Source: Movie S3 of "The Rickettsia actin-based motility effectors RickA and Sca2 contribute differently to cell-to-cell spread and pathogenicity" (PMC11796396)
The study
Rickettsia parkeri is a bacterium that lives inside host cells and moves by polymerizing host actin, using two surface proteins, RickA and Sca2. The authors film transposon mutants lacking one or the other to test what each protein does in infected cells, and also infect mice.

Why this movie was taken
It shows the rickA::Tn mutant, which can use only Sca2 for actin-based motility, in human lung epithelial A549 cells late in infection. Cyan: bacteria (GFPuv). Magenta: host plasma membrane (TagRFP-t-farnesyl). Gray: filamentous actin (LifeAct-3xTagBFP). Spinning disc confocal, 60x objective, 33°C, one image every 20 s. The printed clock is hours:minutes:seconds after infection, from 28:11:00 to 28:23:40. Scale bar 5 µm; it is longer in the last frame, so the view is magnified there. The yellow arrowhead is an added mark, not explained in the available text.

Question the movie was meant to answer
How do bacteria with only Sca2-driven motility behave relative to host actin and plasma membranes, and do any pass between cells?

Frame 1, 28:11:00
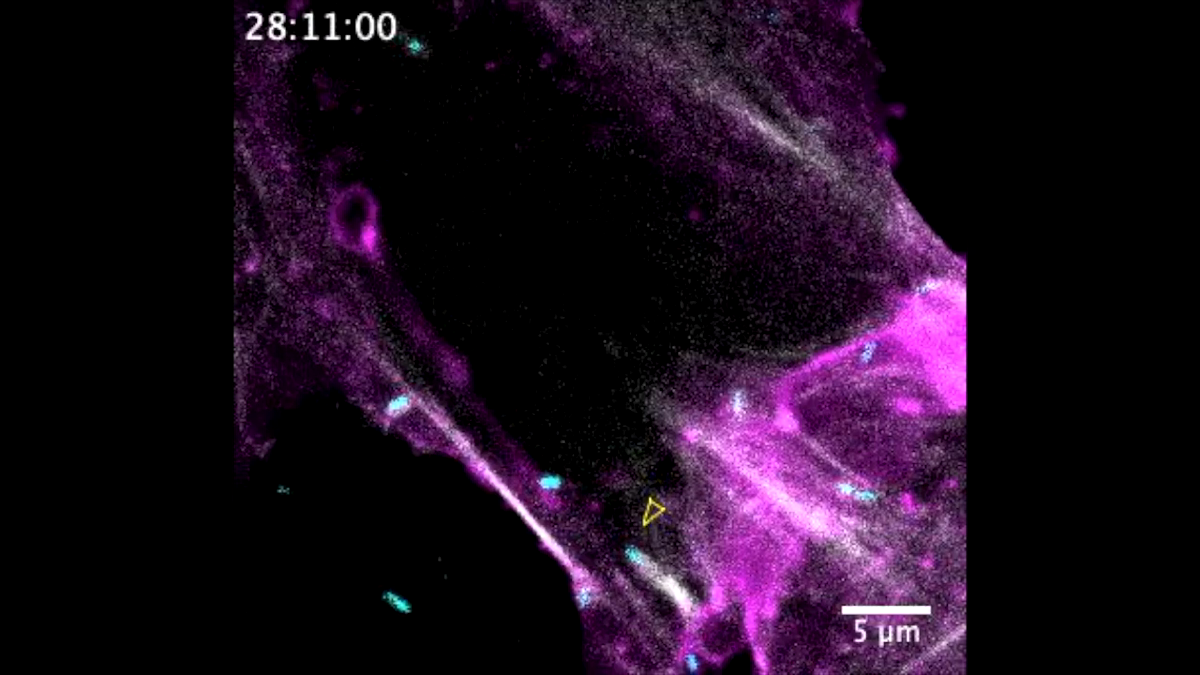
Rickettsia parkeri lives free in the host cytosol and moves by making host actin polymerize at its surface, so the growing filaments push it forward and remain behind as a tail. In earlier work, RickA activates the host Arp2/3 complex and drives motility soon after entry. Sca2, a formin-like protein concentrated at one pole, nucleates and elongates unbranched filaments, powering faster, straighter movement later in infection. With rickA disrupted, any actin-based propulsion here should depend on Sca2. The test is whether that is enough to carry bacteria through the cytoplasm, and what happens when they meet the plasma membrane.

At 28 h, Sca2-driven assembly is clearly active on one bacterium, beside the arrowhead: a dense LifeAct tail about 4 µm long trails from one pole, so it is probably heading away from the strongly farnesyl-labelled cell region behind it. Most other bacteria have no distinct tail, so only a minority are polymerizing actin strongly at this moment. The host's own actin is bundled into stress fibres, including a taut one along a cell edge, with a tailless bacterium near it. A few bacteria lie where neither host marker is detectable, perhaps inside non-expressing cells or outside cells. No crossing between cells can be judged yet.

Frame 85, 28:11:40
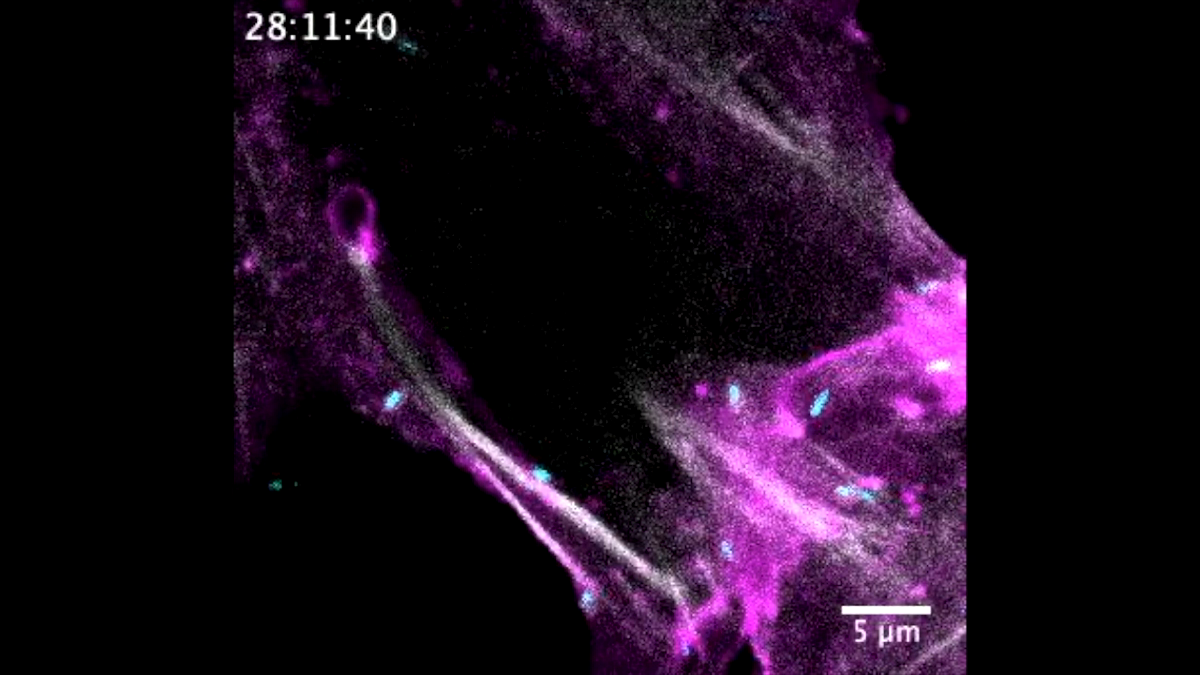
Sca2 alone drives fast, sustained motility: the bacterium marked at the start has run the length of the narrow strip of host cell in 40 s. At 28:11:20 it is plainly visible at the tip of its growing LifeAct track, about 12 µm from its start, and has already passed a bacterium that barely moves. By 28:11:40 the track has gained roughly another 11 µm and is about 27 µm long, still rooted where the tail began. The older filaments have therefore stayed in place while new actin was added behind the advancing pole. Both intervals give about 0.6 µm/s, so it did not slow as the track lengthened. This fits the long tails and faster late motility attributed to Sca2 in other work (PMC5964526).

The gently curved track follows the cell's long axis and ends at the base of a farnesyl-lined ring that was already there, so this bacterium did not create the ring. The bacterium is no longer distinct at that end, probably because it has left the focal plane or lies within the bright label. Whether it pushes into the ring's membrane is unresolved, and no transfer between cells is shown.

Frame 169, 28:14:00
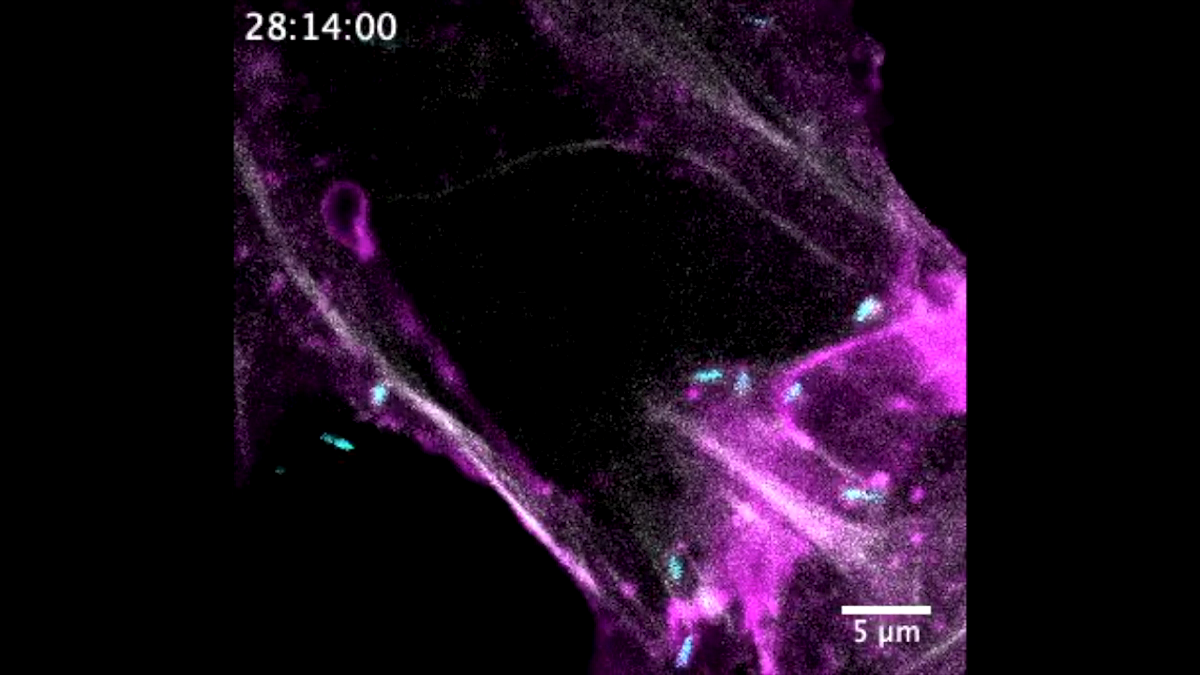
The lead bacterium crosses most of the host cell, then stalls and loses its actin tail where that cell meets its brightly farnesyl-labelled neighbour. It reappears by skirting the membrane ring, turning sharply and continuing at about 0.6 µm/s, so the ring deflects it or lies beside its path. Its LifeAct track shows that the dark central region is inside a host cell, not a gap. By 28:13:00 it is at the border, and a minute later it has moved less than 1 µm. The oldest actin fades first while the path holds its shape, as expected if filaments disassemble with age and assembly at the pole has stopped. R. parkeri protrusions are reported to lack actin tails (PMC6292572), but I see no protrusion or crossing here.

A second bacterium meets the same border first. At 28:12:20 it lies along the neighbour's outer edge, and 20 s later it is about 9 µm on, past the bend, at the end of a curved LifeAct trail that follows that edge. It then loses its tail and only creeps. A third leaves the cell-edge fibre after 28:13:20 and heads a new track past the ring. Meanwhile a haloless bacterium that was just inside the neighbour's outline settles on the membrane at the bend, so the neighbour is probably already infected.

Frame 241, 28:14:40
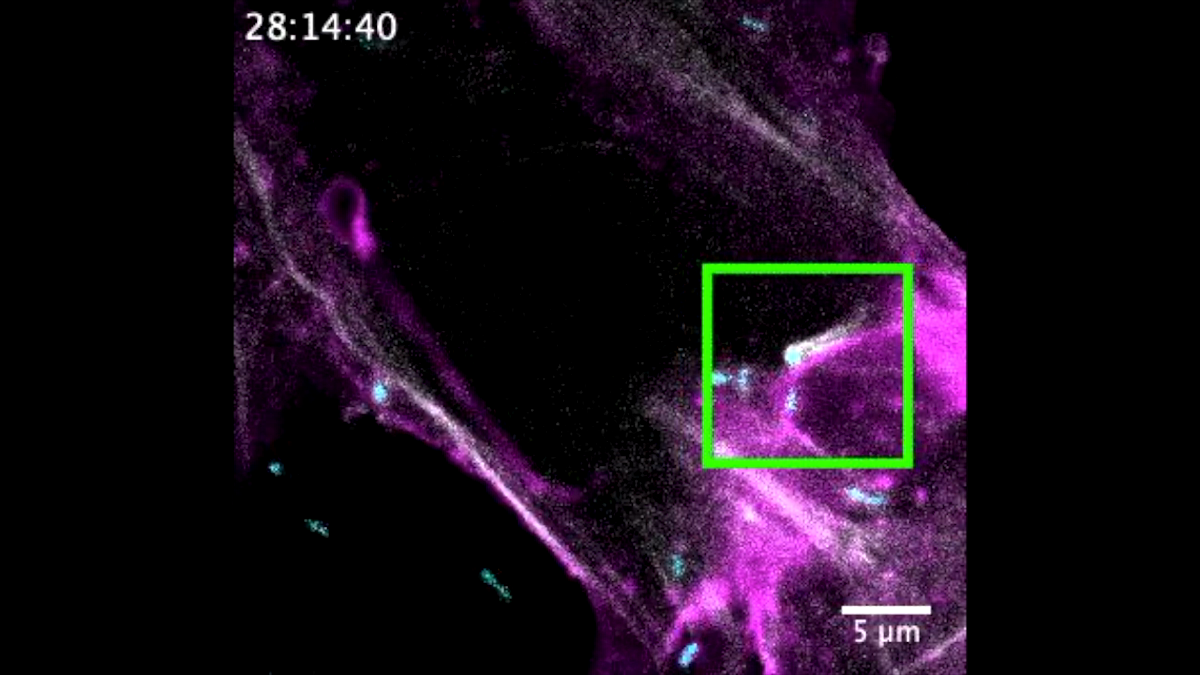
The lead bacterium has restarted actin-based motility, so its stall at the border was a pause, not the start of a crossing. It turned sharply and now runs along the farnesyl-labelled edge of the neighbouring cell, trailing a new, dense LifeAct tail on the side it came from. Sca2 has therefore resumed filament assembly at the rear pole, and the membrane seems to steer the bacterium along it rather than yield.

It is also slower: about 3.6 µm in the first 20 s, then just over 1 µm in the next, well below its earlier 0.6 µm/s. It now looks round and partly wrapped in actin, probably tilting out of the focal plane, which would hide some movement. Slower propulsion with continued assembly could explain the short, thick tail.

The old track has almost vanished, so those filaments disassemble within a minute or two. The bacterium remains outside the neighbour's edge, and I see no protrusion.

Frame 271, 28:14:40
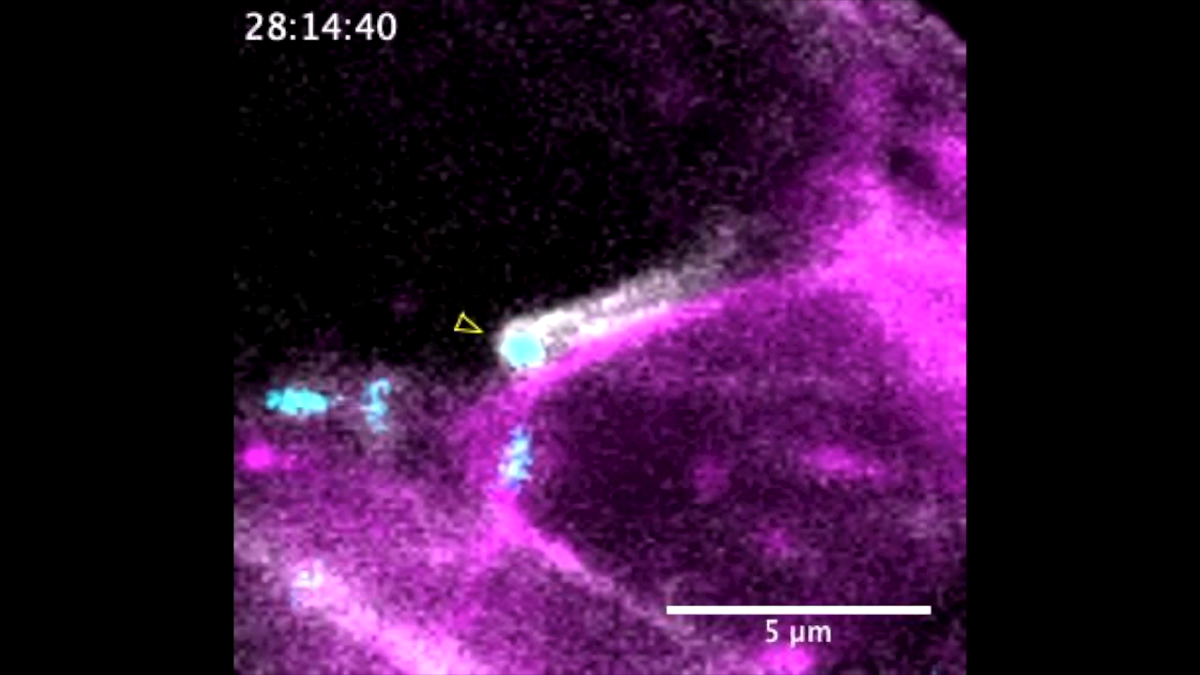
No time passes here: this is the same moment, magnified, so it sharpens the anatomy without adding movement. Sca2-driven actin assembly has built a LifeAct tail about 4.5 µm long against the outside of the neighbour's farnesyl-labelled edge. Just behind the bacterium the tail looks brighter along its flanks than in its core, perhaps because filaments grow from around the pole rather than only its tip.

The bacterium looks round and about 0.8 µm across, as a rod seen nearly end-on would, and LifeAct also surrounds its far side. This supports tilting out of the focal plane. The farnesyl line beneath it runs on without an obvious dent, and no bright membrane wraps its front, so I still see no protrusion. Two closely apposed membranes could not be separated here.

Around the bend, a tailless bacterium overlaps the same membrane line. It was just inside the neighbour's outline before settling there, so it is probably a resident of the neighbour rather than a bacterium arriving from the donor, although overlap of the two cells cannot be excluded. It matters because any bacterium that later appears inside the neighbour has to be told apart from this one.

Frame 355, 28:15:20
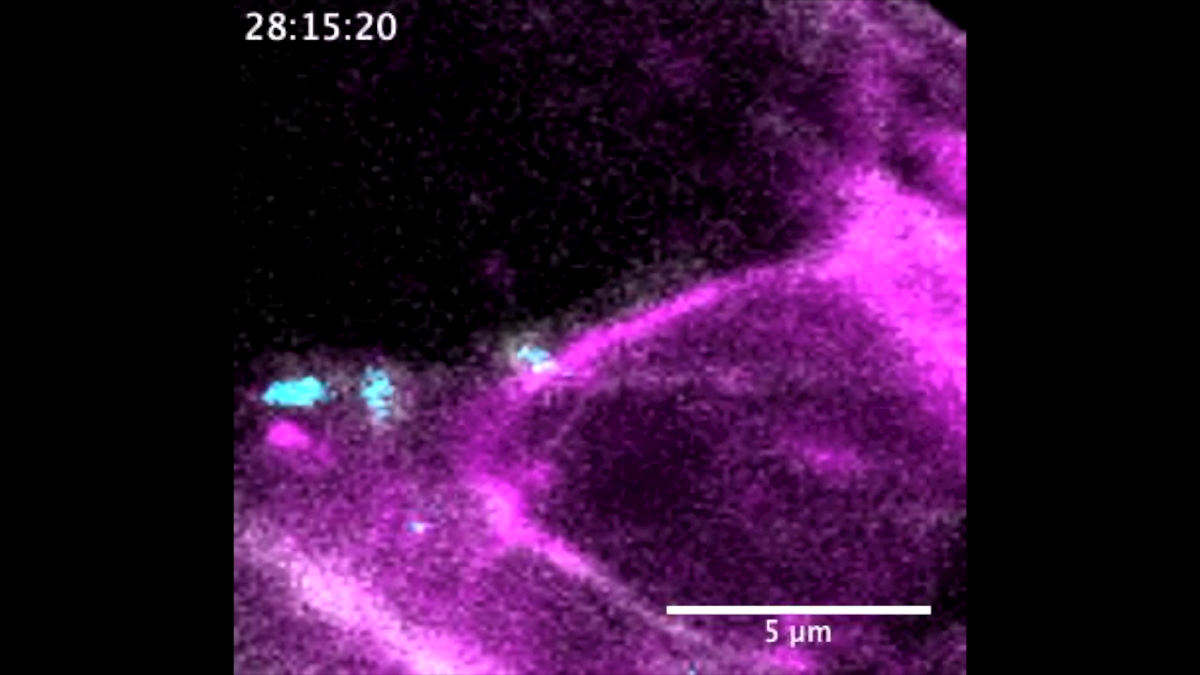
The lead bacterium has stalled again and its Sca2-built tail has come apart. At 28:15:00 it has not moved, the tail is already fainter and a gap has opened just behind the bacterium. By 28:15:20 only a faint haze marks the former path. A gap at the pole suggests that assembly there stopped before the older filaments had disassembled. Over the 40 s the bacterium shifts only about 0.3 µm, towards the neighbour's farnesyl-labelled edge.

Its GFPuv signal is also smaller and dimmer, so it may be tilting or sinking out of focus, which could hide some remaining actin. It now touches or overlaps the membrane line, with a small LifeAct-rich spot at the contact. Tail-free protrusions are reported for R. parkeri (PMC6292572), but this bacterium earlier restarted after a similar stall. I see no protrusion or enclosing membrane, so entry is only a possibility.

Inside the neighbour, a bright bacterium with no membrane halo appears at 28:15:00 about 3 µm from the lead one and is gone 20 s later. The bacterium at the bend vanished as this one appeared, so it is probably the same resident, now moving. The neighbour therefore holds another mobile bacterium close to the contact site.

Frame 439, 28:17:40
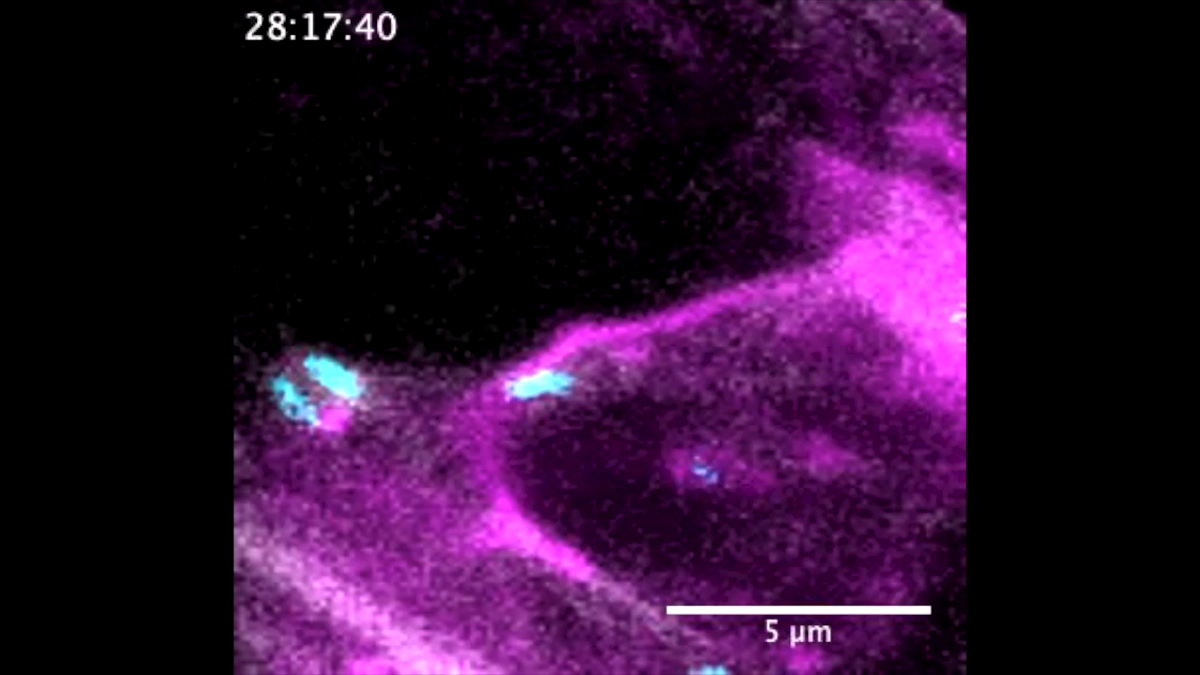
The lead bacterium has apparently passed into the neighbouring cell, so a membrane I described as steering it does give way. Within 20 s it vanishes from the contact site and a dimmer GFPuv signal appears about 1.7 µm away, inside the neighbour's edge. That signal is wrapped in farnesyl label that seems joined to the border membrane, as expected for a short protrusion pushed into the neighbour. By 28:16:20 it lies deeper, with no visible link to the border. It then hardly moves and keeps its farnesyl halo, so it is probably in a membrane vacuole it has not escaped, though a stalk could run out of plane.

No LifeAct tail accompanies this passage, which fits reports that R. parkeri protrusions lack actin tails (PMC6292572). Passage without RickA also agrees with earlier work finding RickA dispensable for spread in vitro (PMC8428839).

A bright, haloless bacterium comes and goes beneath the border. It is probably the neighbour's resident bacterium, seen there before the lead one disappeared. The two coexist from 28:16:20, and only the deeper one is membrane-wrapped, which favours it as the newcomer. Because the resident was within a few micrometres and out of view when the wrapped signal first appeared, a swap of identities during the 20 s gap cannot be excluded.

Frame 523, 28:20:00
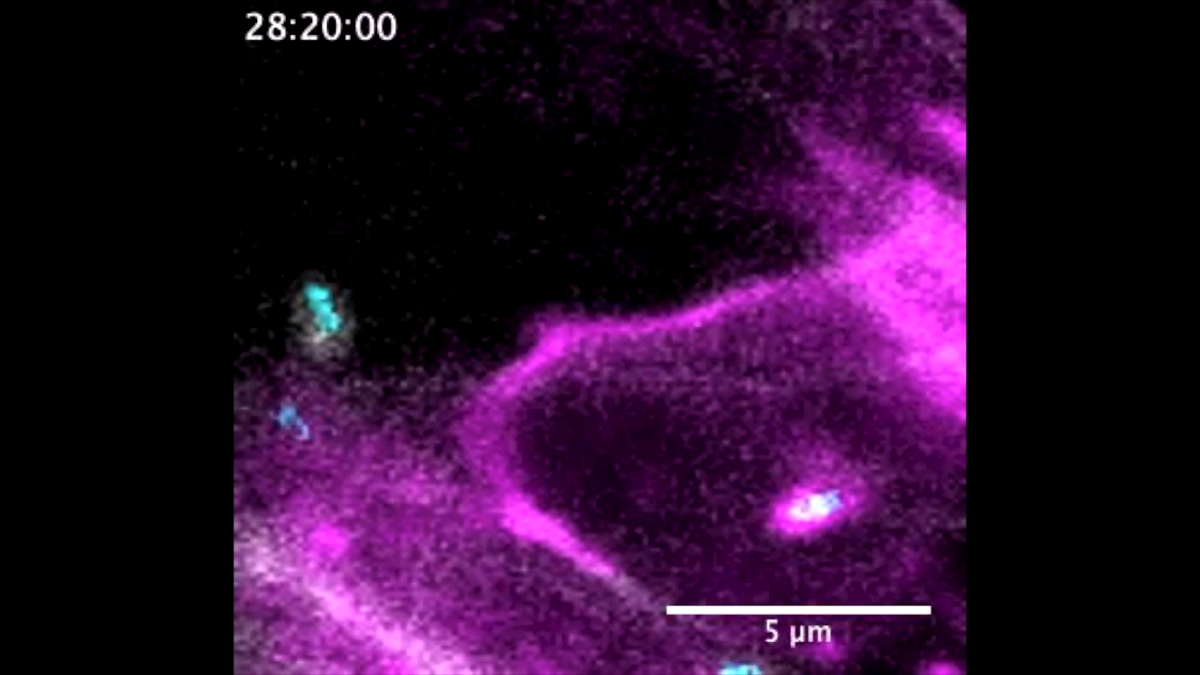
The transferred bacterium now sits deeper in the recipient cell and is still enclosed by membrane, which strengthens the case for a vacuole pinched off from the protrusion. It drifts about 2.2 µm farther from the border in 140 s, roughly 0.02 µm/s, with no LifeAct tail or visible stalk. This looks like vacuole transport or cell movement rather than Sca2-driven motility. Its farnesyl rim and GFPuv brighten together, so much of the gain may be a return to focus; LifeAct at the core cannot be separated from overlap of the other two signals. Nothing shows escape.

The haloless bacterium under the border disappears within 20 s, leaving a LifeAct-rich streak along the membrane that fades within about a minute. It probably moved off by actin assembly, destination unknown.

In the donor region, another bacterium creeps about 1.3 µm within a diffuse LifeAct cloud. A farnesyl-rich vesicle nearby moves independently of the bacteria, so this marker also labels internal membranes.

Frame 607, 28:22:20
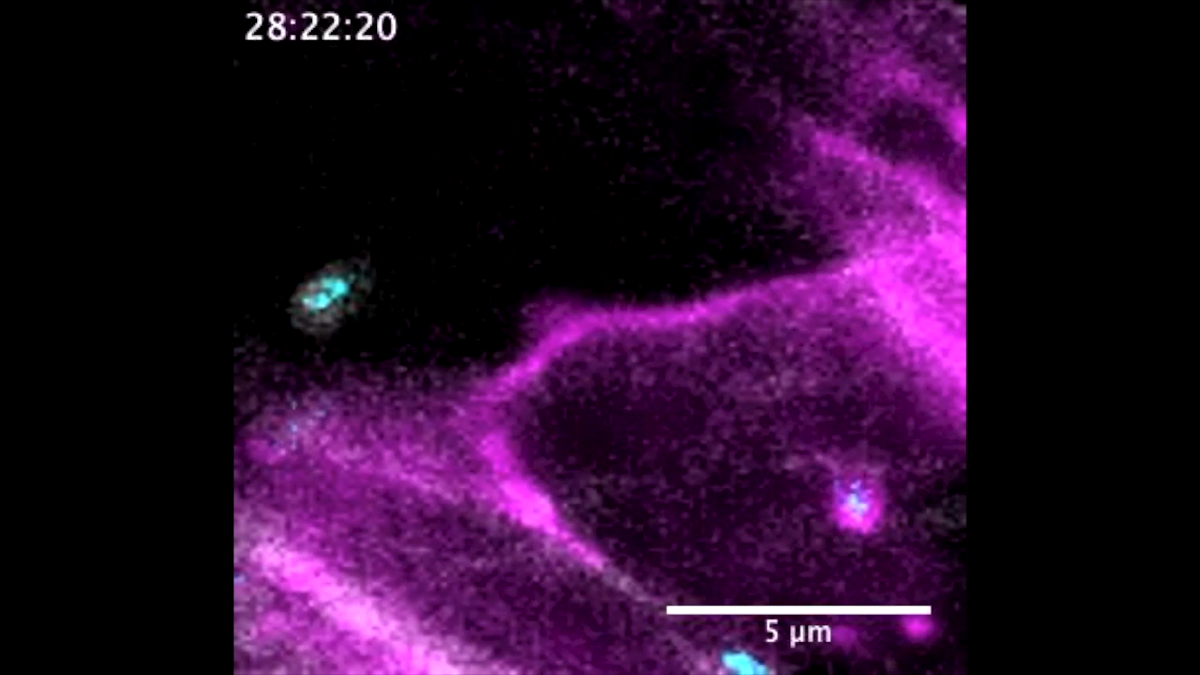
The transferred bacterium is still in its membrane compartment in the recipient cell, at least 5 minutes after entry, and shows no sign of restarting Sca2-driven motility. It moves only about 0.9 µm in 140 s, mostly after 28:21:00, and turns from lengthwise to nearly end-on. A passively carried vacuole could do this.

From 28:22:00 GFPuv and farnesyl both dim, and the rim ends up strongest on one side and weak on the side facing the upper border. That could be an early breach, but tilting or sinking out of focus explains it equally well. A faint strand leaves the weak side; it might be residual stalk or actin, so pinching off remains unproven.

In the donor region, the bacterium in the LifeAct cloud swings round by well over 45° yet hardly advances. Actin surrounds it instead of forming a polar tail, so its forces probably do not add up to propulsion. A haloless bacterium appears beside the lower border at 28:21:20 and is gone 20 s later. At 28:22:00 another such signal, perhaps the same bacterium, lies just beneath the neighbour's upper border and is also gone after 20 s. Bacteria without a membrane wrap thus still move near or within the neighbour, while the wrapped one stays put.

